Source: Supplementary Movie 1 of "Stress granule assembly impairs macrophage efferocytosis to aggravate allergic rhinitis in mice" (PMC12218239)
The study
The authors examine stress granules, cytoplasmic membraneless bodies of RNA-binding proteins and untranslated mRNAs, in macrophages of the mouse and human nasal mucosa, and test what they do in allergic rhinitis.

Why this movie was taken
It is a fluorescence recovery after photobleaching (FRAP) test in the mouse macrophage line RAW 264.7. Cells were transfected with G3BP1-GFP (green), a tagged stress granule scaffold protein, and given sodium arsenite (NaAsO2), an oxidative stressor. Companion movies use house dust mite allergen or nasal macrophages. A pulse bleached 70-80% of the fluorescence in a rectangular region, which was then followed by confocal microscopy. Single panel, one colour. The caption mentions 1 min, but the frame interval is not stated and no clock is visible in the frames supplied. Printed scale bar 25 µm. An orange arrow is present in the last frame; the paper does not explain it, but it probably points to the bleached region.

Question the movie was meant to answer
How does G3BP1-GFP fluorescence in the bleached region behave over time after the pulse?

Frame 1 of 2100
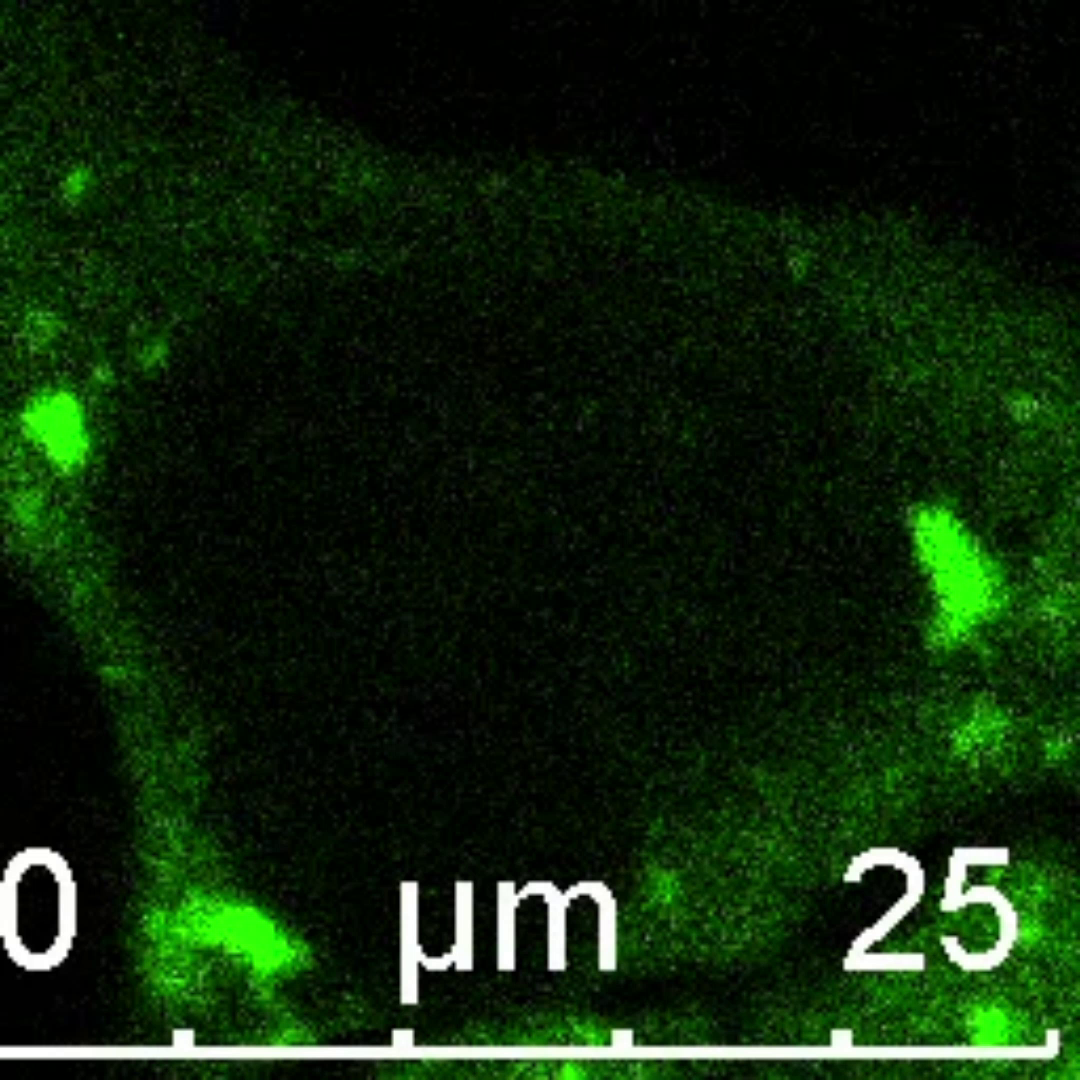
This macrophage has been pushed into a stress response, and much of its G3BP1-GFP has left the diffuse cytoplasmic pool for stress granules. Arsenite is known to activate the kinase HRI, which phosphorylates eIF2α and blocks translation initiation. Ribosomes then run off, and the exposed mRNA binds G3BP1 dimers, crosslinking them into a condensate. Three large granules, roughly 2-3 µm long, sit in the cytoplasm around a broad dark area that is probably the nucleus, from which G3BP1 is largely excluded. Fainter, smaller foci lie nearby and could be young granules, or larger ones caught out of focus. The dim haze between them is unassembled G3BP1, the reservoir from which a granule can draw. The large granules are irregular or elongated rather than round, which may reflect fusion, a stiffer interior or crowding against the nucleus.

FRAP asks whether the scaffold is locked in place or keeps exchanging. If G3BP1 binds transiently, unbleached molecules from the cytoplasm should replace bleached ones; a solid-like assembly would stay dark. All three large granules are still bright, so this is probably the state before the pulse, although their signal looks saturated, which would hide modest intensity differences.

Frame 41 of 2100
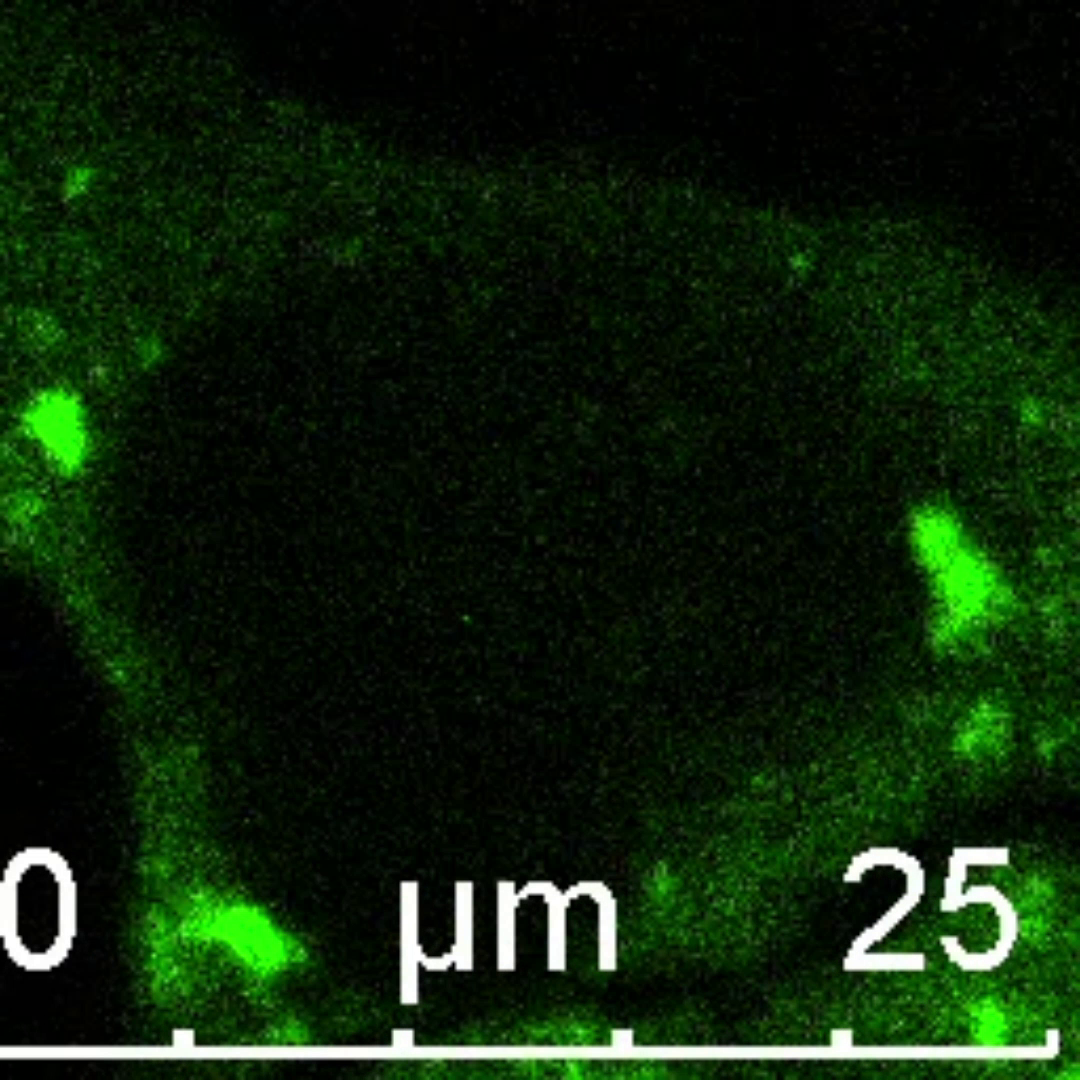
The stress granules hold steady over this interval, with no sign yet of the bleaching pulse. All three large granules stay bright, keep their irregular outlines and remain at the same places around the presumed nucleus. The fainter foci beside them persist too, flickering no more than the noise allows. None of the granules visibly fuses, splits or rounds up, though without a known frame interval that cannot tell us whether they are stiff or simply watched too briefly.

A constant appearance does not mean the molecules are still: G3BP1 could be entering and leaving each granule at equal rates, and with every molecule equally fluorescent that traffic would be invisible. The pulse is needed to mark one population. The dilute cytoplasmic G3BP1 looks at most slightly dimmer, which could be mild bleaching from scanning rather than recruitment into granules, since no granule visibly grows.

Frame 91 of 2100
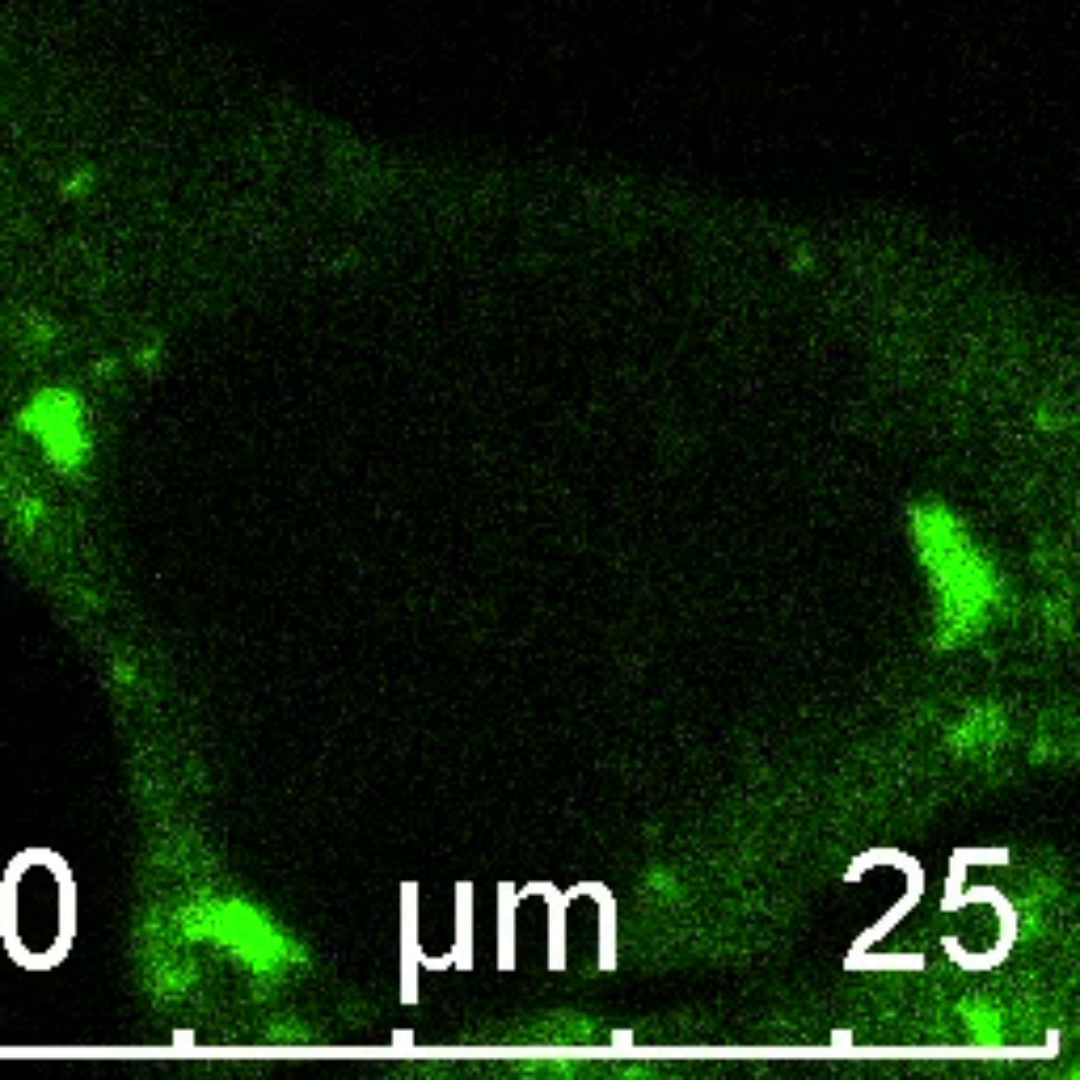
The stress granules remain assembled and unbleached, so this stretch still reads as the baseline before the pulse. All three large granules keep their brightness and their places around the presumed nucleus, and the fainter foci beside the elongated granule persist without merging into it. That granule's outline looks slightly smoother on its outer side, but the change is about the size of the noise at its edge and is not good evidence of liquid-like relaxation.

Persistent small foci so close to a large granule suggest that coarsening is slow here. Crowded cytoplasm or tethering to cytoskeleton could be keeping them apart, though neither is visible, and the time elapsed is unknown. The dilute G3BP1 pool also shows no clear further loss, so the granules and their surrounding reservoir look close to steady state. That makes a useful reference, because a later drop confined to one granule could then be attributed to the pulse.

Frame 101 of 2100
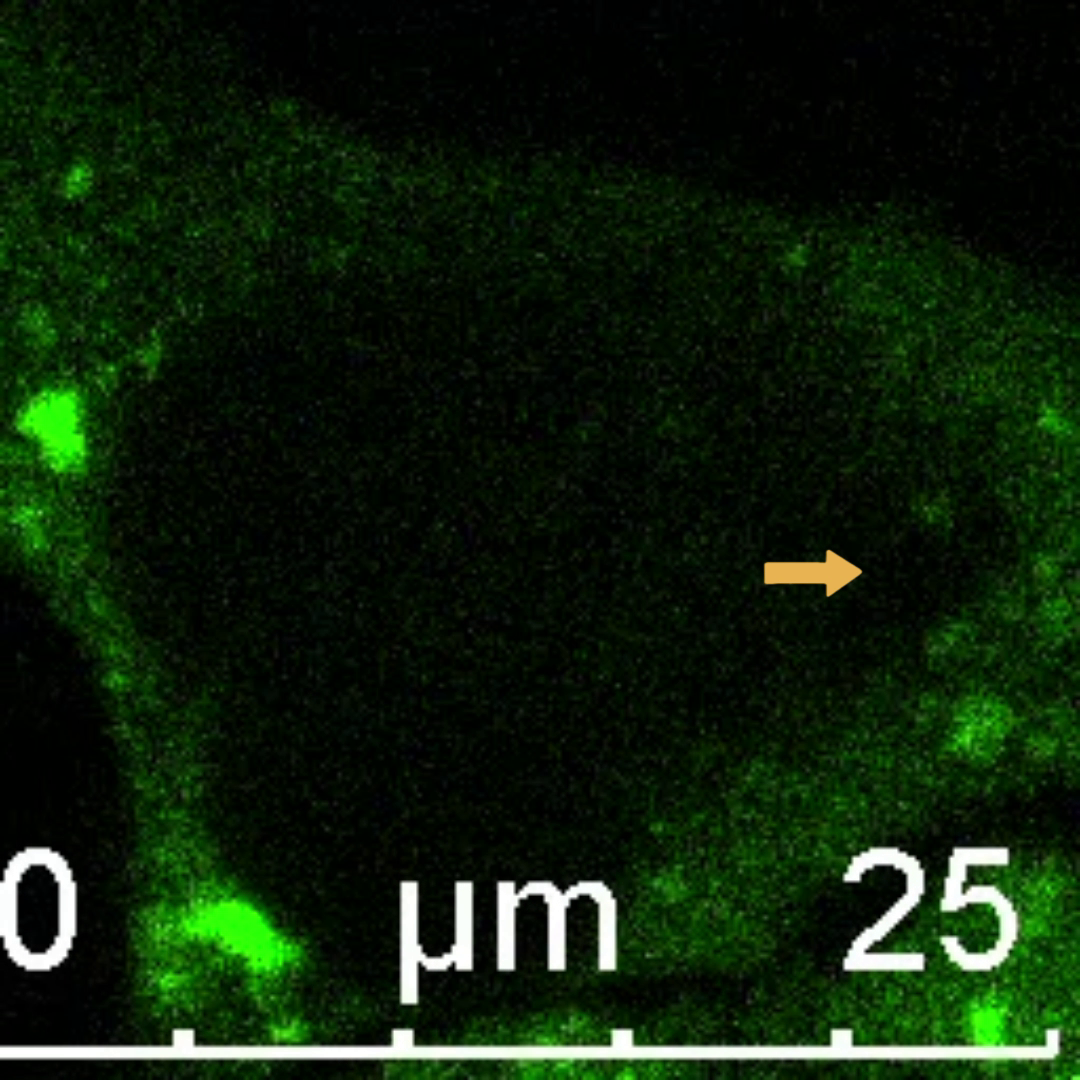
The pulse has now destroyed the fluorescence of G3BP1-GFP in the elongated stress granule, marking its molecules without necessarily removing them. That granule goes from bright to nearly background in one abrupt step, while the two other large granules and the small focus just below it stay lit. Dissolution or drift out of focus could also darken a granule, but such a sudden loss at the arrowed site fits bleaching far better, and the surrounding cytoplasm shows no burst of released G3BP1. The condensate is therefore probably still there, built from scaffold whose GFP no longer shines.

Faint patches remain near both ends of its former position, perhaps granule tips outside the bleached rectangle or small foci previously hidden by its glare. The bleached site looks darker than nearby cytoplasm, so the dilute pool there was probably hit too. Any return of signal must now come mainly from intact G3BP1 arriving from elsewhere; none is evident yet.

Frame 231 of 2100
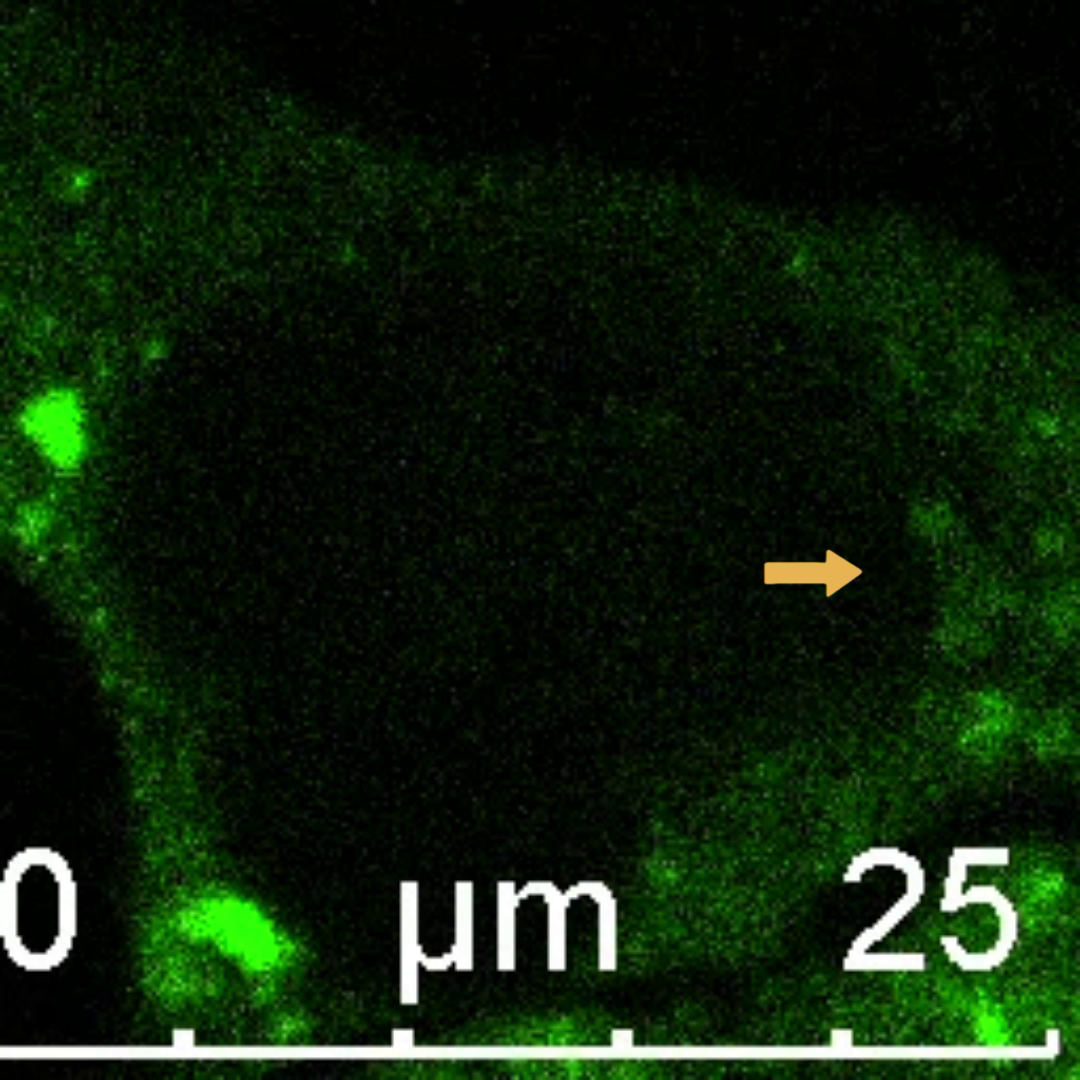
Unbleached G3BP1-GFP is moving back into the bleached site, steadily through the whole interval, and has so far restored it to about the level of the dilute cytoplasm. The pocket that was almost black just after the pulse fills with a dim, patchy haze, and the cytoplasm's border with the presumed nucleus shows again. The signal roughly doubles without a pause, which is about one seventh of what the pulse removed, and no bright elongated granule reappears yet.

The simplest reading is that free G3BP1 diffuses in from neighbouring cytoplasm and replaces the bleached dilute pool, while some already binds inside the dark condensate. A signal no brighter than its surroundings cannot separate the two, but the absence of a pause gives no sign that one step finishes before the other begins. If the granule is still there and exchanging, its signal should climb above the cytoplasm as bleached scaffold leaves and intact G3BP1 takes its binding sites.

The two unbleached large granules keep their brightness and shape, so there is no sign that stress granules are dissolving across the cell.

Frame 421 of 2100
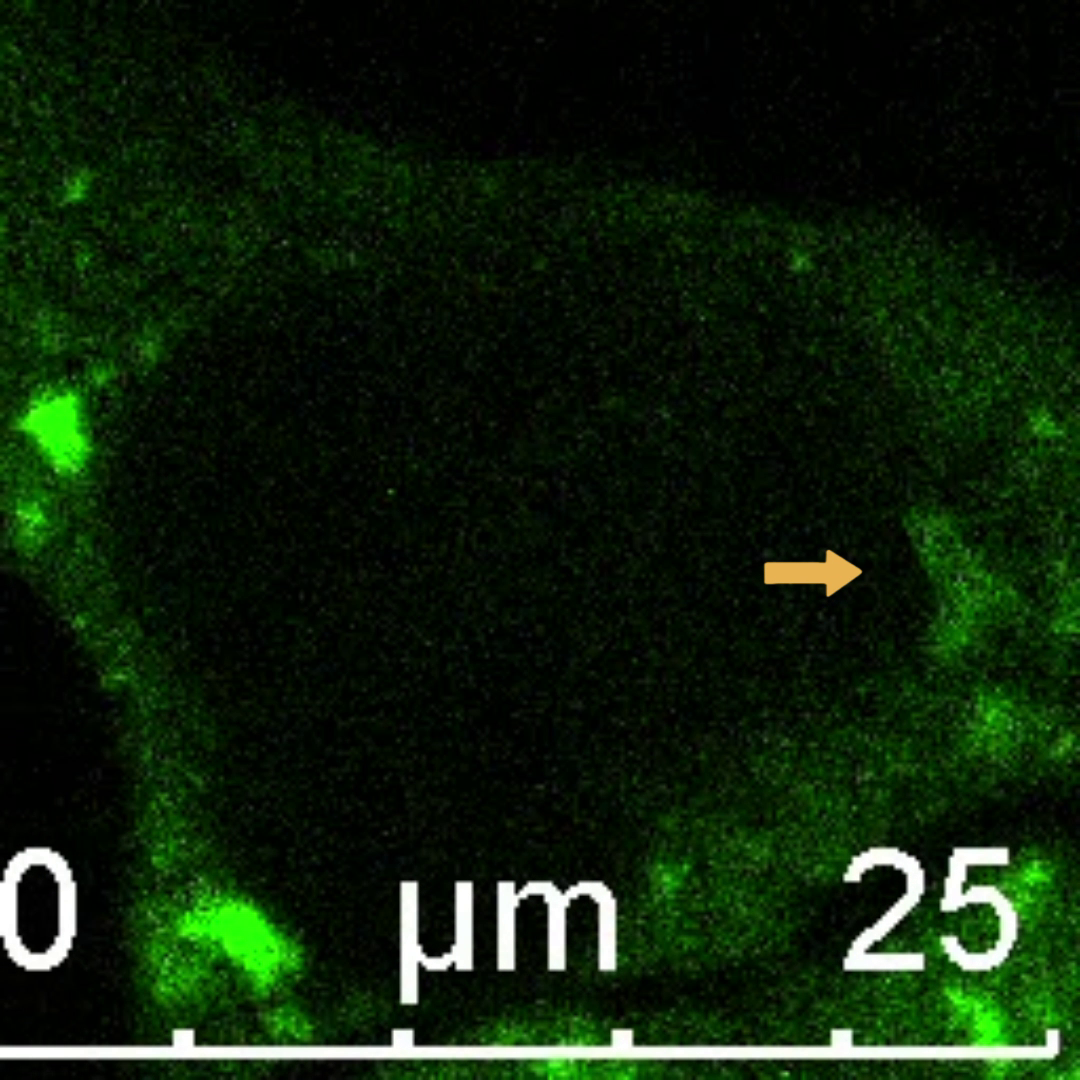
G3BP1-GFP is now accumulating in the bleached stress granule itself, because the signal there has begun to rise above the cytoplasm around it. A dim, elongated body gradually emerges from the patchy haze, lying along the edge of the presumed nucleus where the granule sat before the pulse. Free diffusion alone would only level the site with its surroundings, so this enrichment points to intact G3BP1 binding there.

The simplest explanation is that the condensate survived and its scaffold exchanges: bleached molecules leave, and fluorescent ones from the cytoplasm take their places on mRNA and partner proteins. Net growth by new G3BP1, or the body shifting into focus, could also contribute.

Recovery is slow and far from complete, as the body stays much dimmer than the two unbleached granules. Those remain bright, but their saturation would hide a small loss of G3BP1 to the shared pool.

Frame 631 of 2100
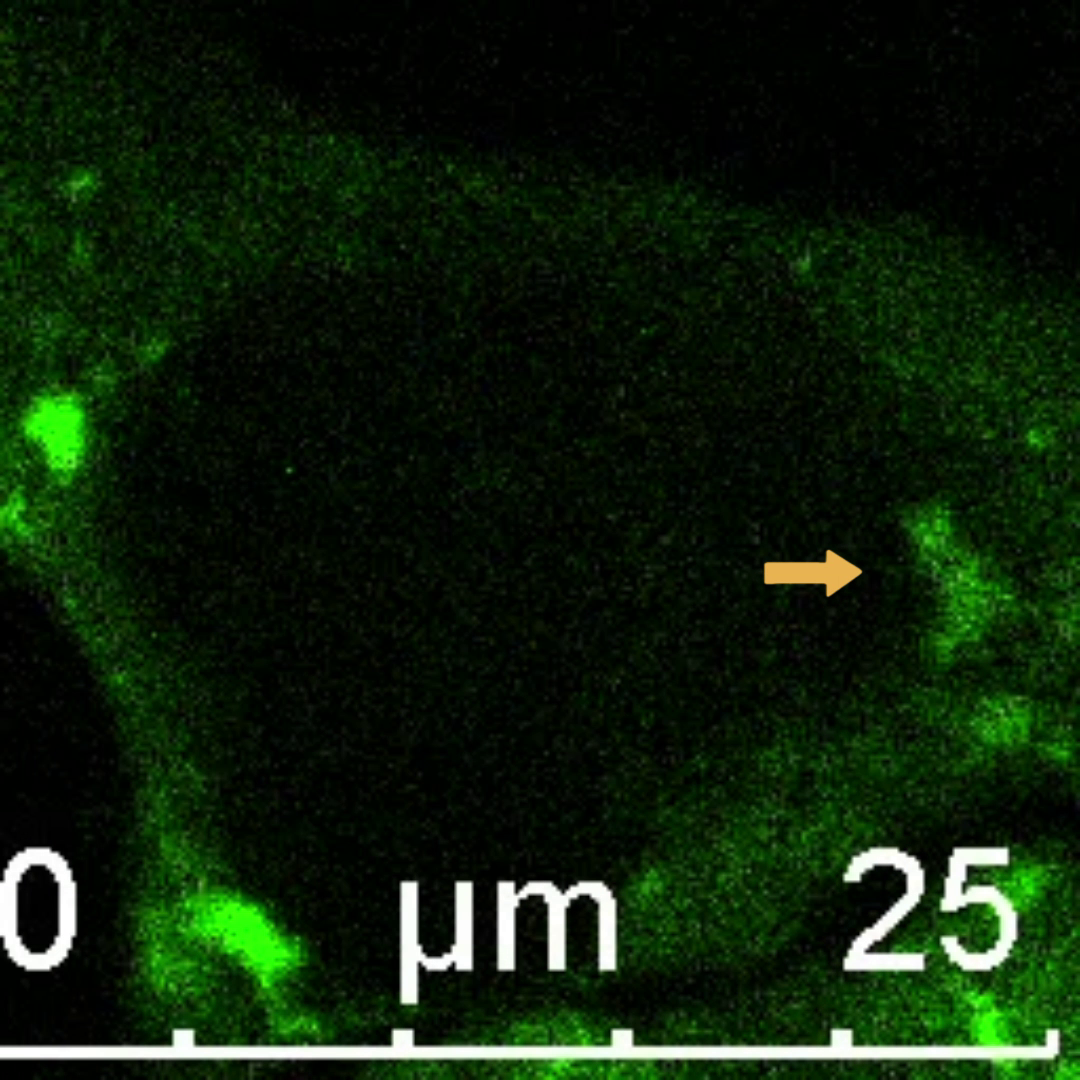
The bleached stress granule keeps taking up intact G3BP1-GFP, but slowly. Its body stands out more clearly from the cytoplasm than before, mostly through a gradual gain in contrast, and it has regained about two fifths of what the pulse removed. Signal returns along the whole elongated body rather than visibly advancing from one end, which fits exchange with the surrounding cytoplasm over much of its surface, although noise could hide a shallow gradient. The angular outline persists without rounding up, so a lasting mRNA-protein network probably holds the shape while individual G3BP1 molecules turn over.

The unbleached granule across the presumed nucleus blunts its pointed outer corner, but its area stays within about 3%, so this is a small edge fluctuation or focus shift rather than compaction or loss of G3BP1. Neither unbleached granule shows signs of dissolving.

